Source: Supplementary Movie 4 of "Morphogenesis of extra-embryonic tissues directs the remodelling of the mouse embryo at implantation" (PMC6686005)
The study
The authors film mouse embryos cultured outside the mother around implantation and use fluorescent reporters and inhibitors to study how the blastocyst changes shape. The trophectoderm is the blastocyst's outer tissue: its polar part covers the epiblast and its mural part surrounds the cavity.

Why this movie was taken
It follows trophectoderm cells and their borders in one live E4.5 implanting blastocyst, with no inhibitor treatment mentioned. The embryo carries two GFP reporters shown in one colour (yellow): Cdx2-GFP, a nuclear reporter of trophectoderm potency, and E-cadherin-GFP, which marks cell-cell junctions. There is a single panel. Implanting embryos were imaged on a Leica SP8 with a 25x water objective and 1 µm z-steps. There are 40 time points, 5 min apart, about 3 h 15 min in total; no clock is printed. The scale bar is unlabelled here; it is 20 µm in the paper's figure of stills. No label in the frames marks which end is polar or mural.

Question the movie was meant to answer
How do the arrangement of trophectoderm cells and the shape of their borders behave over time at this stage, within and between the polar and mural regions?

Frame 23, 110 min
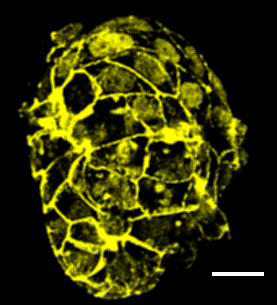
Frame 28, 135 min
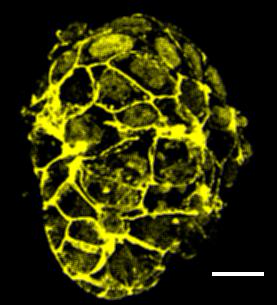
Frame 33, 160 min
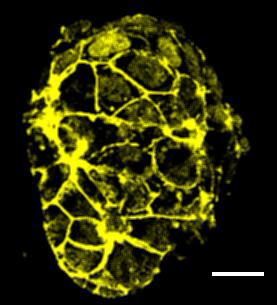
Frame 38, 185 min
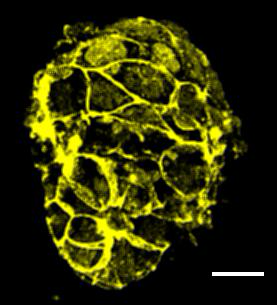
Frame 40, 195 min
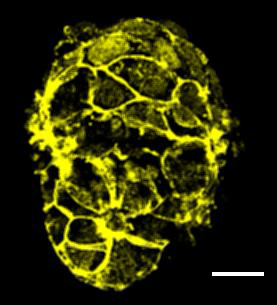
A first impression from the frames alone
Stepped borders become one supracellular line within about 20-30 min and extend across most of the visible face. Seen: between 130 and 160 min separate oblique borders become a nearly straight shared line, and by 180-185 min an arc from the unravelling second node continues it; it bends again by 195 min. Most cells on the brighter side have visible nuclei and the facing cells are mostly dark. Known from the notes' cited work: a polar-mural boundary forms at implantation. What deserves a second look is the speed, the sequence (middle first, second-node end later) and the partial loss of straightness at the end, which suggests fluctuating rather than permanent tension. Inference: a shared actomyosin cable; myosin is unlabelled.

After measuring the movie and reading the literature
Embryo's tissue border straightens as published
In one implanting mouse blastocyst the stepped border between the two outer-tissue regions really does straighten over about seven frames, but this is the event the source paper itself reports, and its speed is uncertain because the paper gives two conflicting clocks for what appears to be the same recording.

What cannot be tested comes first: the movie has no myosin signal, no laser cut, no image stacks and no second embryo in which the line can be traced. Everything below is one border in one embryo.

The border between polar and mural trophectoderm does straighten. Its path was 1.23 times the straight distance at 125 min and 1.03 times at 160 min. Larger placement errors, and tracing with only the end points given, return the same fall, 1.21 to 1.03. It was already changing somewhat earlier.

In close-up, the contact between one polar cell and a dark mural cell shortens from about 11-14 to 6 µm, without disappearing, and the next polar cell spreads along the line. The second node, a saturated patch, opens into a smooth arc. The order is only partly as described: the middle and second-node corners are open before the flank corner, which first sharpens. The bending at the end lies at the flank, where signal is faint; it does not establish fluctuating tension.

A tensed cable remains reasonable, because fixed embryos in the paper carry phosphorylated myosin on this boundary and lose a straight boundary when contractility is blocked. Several measurements here do not favour it. Junction brightness is no higher than on a polar line; the line lengthens from 54 to 64 µm after straightening; a mural line is just as straight. The path does shorten during straightening, as tension predicts. Rotation is unlikely as the sole cause, but the line used to argue this shares two vertices with the border. One neighbour may divide; this is an inference from one cell. The flank cell above the line is dark, so bright and dark cells are not perfectly separated.

This is the paper's own result. Its text cites this movie for angles that widen 'as the entire boundary became linear', and Fig. 2c marks the line. Supplementary Fig. 2 shows a linear border in a fixed embryo. The time course is not plotted in the figures I viewed.

The speed is unsafe. The 0 to 5 h stills appear to match only 20-24 movie frames, by eye. The seven frames of straightening are 35 min on the movie legend's clock, about 90 min on the figure's.

Fly studies already describe transient myosin at forming boundaries and divisions that refine them. What remains is one shrinking contact in one embryo. Original stacks, the true interval and a myosin reporter in several embryos would decide it.

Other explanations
1. Rotation or projection as sole cause, about 15%. FOR: flattened view of a moving embryo, no stacks to unwrap. AGAINST: N/M halves and the line above bends meanwhile, though that line shares vertices.
2. Passive stretching between nodes: about 20% for straightening, 50% for the later phase. FOR: chord 48 to 60 µm overall. AGAINST: path falls 63.5 to 54 µm while chord is nearly constant, f26-33.
3. Division of neighbouring polar cell R as a contributor, about 25%; 1 candidate cell. FOR: its nuclear signal falls 122 to 25 (f25 to f30), the cell enlarges, two compartments later. AGAINST: the second may be a neighbour; R stays dim; no lineage tracking possible.
4. Late bend as fluctuating tension, about 10%: 1 event, last frames, flank only, near the limb; fading or rotation likelier.

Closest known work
PMC6686005 (source, opened): same event, apparently same embryo; left over is only the time course and N/M shortening, n = 1.
PMC7816124 (opened, passages): follow-up citing the boundary, saying a cable-like structure is only seen from cup to egg cylinder stage; no straightening dynamics in the passages read.
PMC10022687 (opened, passages): fly abdomen; tension raised and myosin transiently enriched as a boundary forms, tension biases cell rearrangement. Different animal, direct measurements.
PMC12951602 (opened, passages): fly mesectoderm boundary; roughness falls over 40 min, divisions deform and refine it. Different tissue.
PMC10157138 and PMC6302072: search abstracts only.

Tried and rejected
Tracing artefact (end-points-only and ±4 px retests agree). Rising or enriched junction GFP on the line (none; partly saturated). Straightness as unique to the boundary (mural line equally straight). Clean bright/dark separation (D1 dark). Complete neighbour exchange (N/M persists). Measured repeat in Movie 5 (not traceable). Frame repeats.

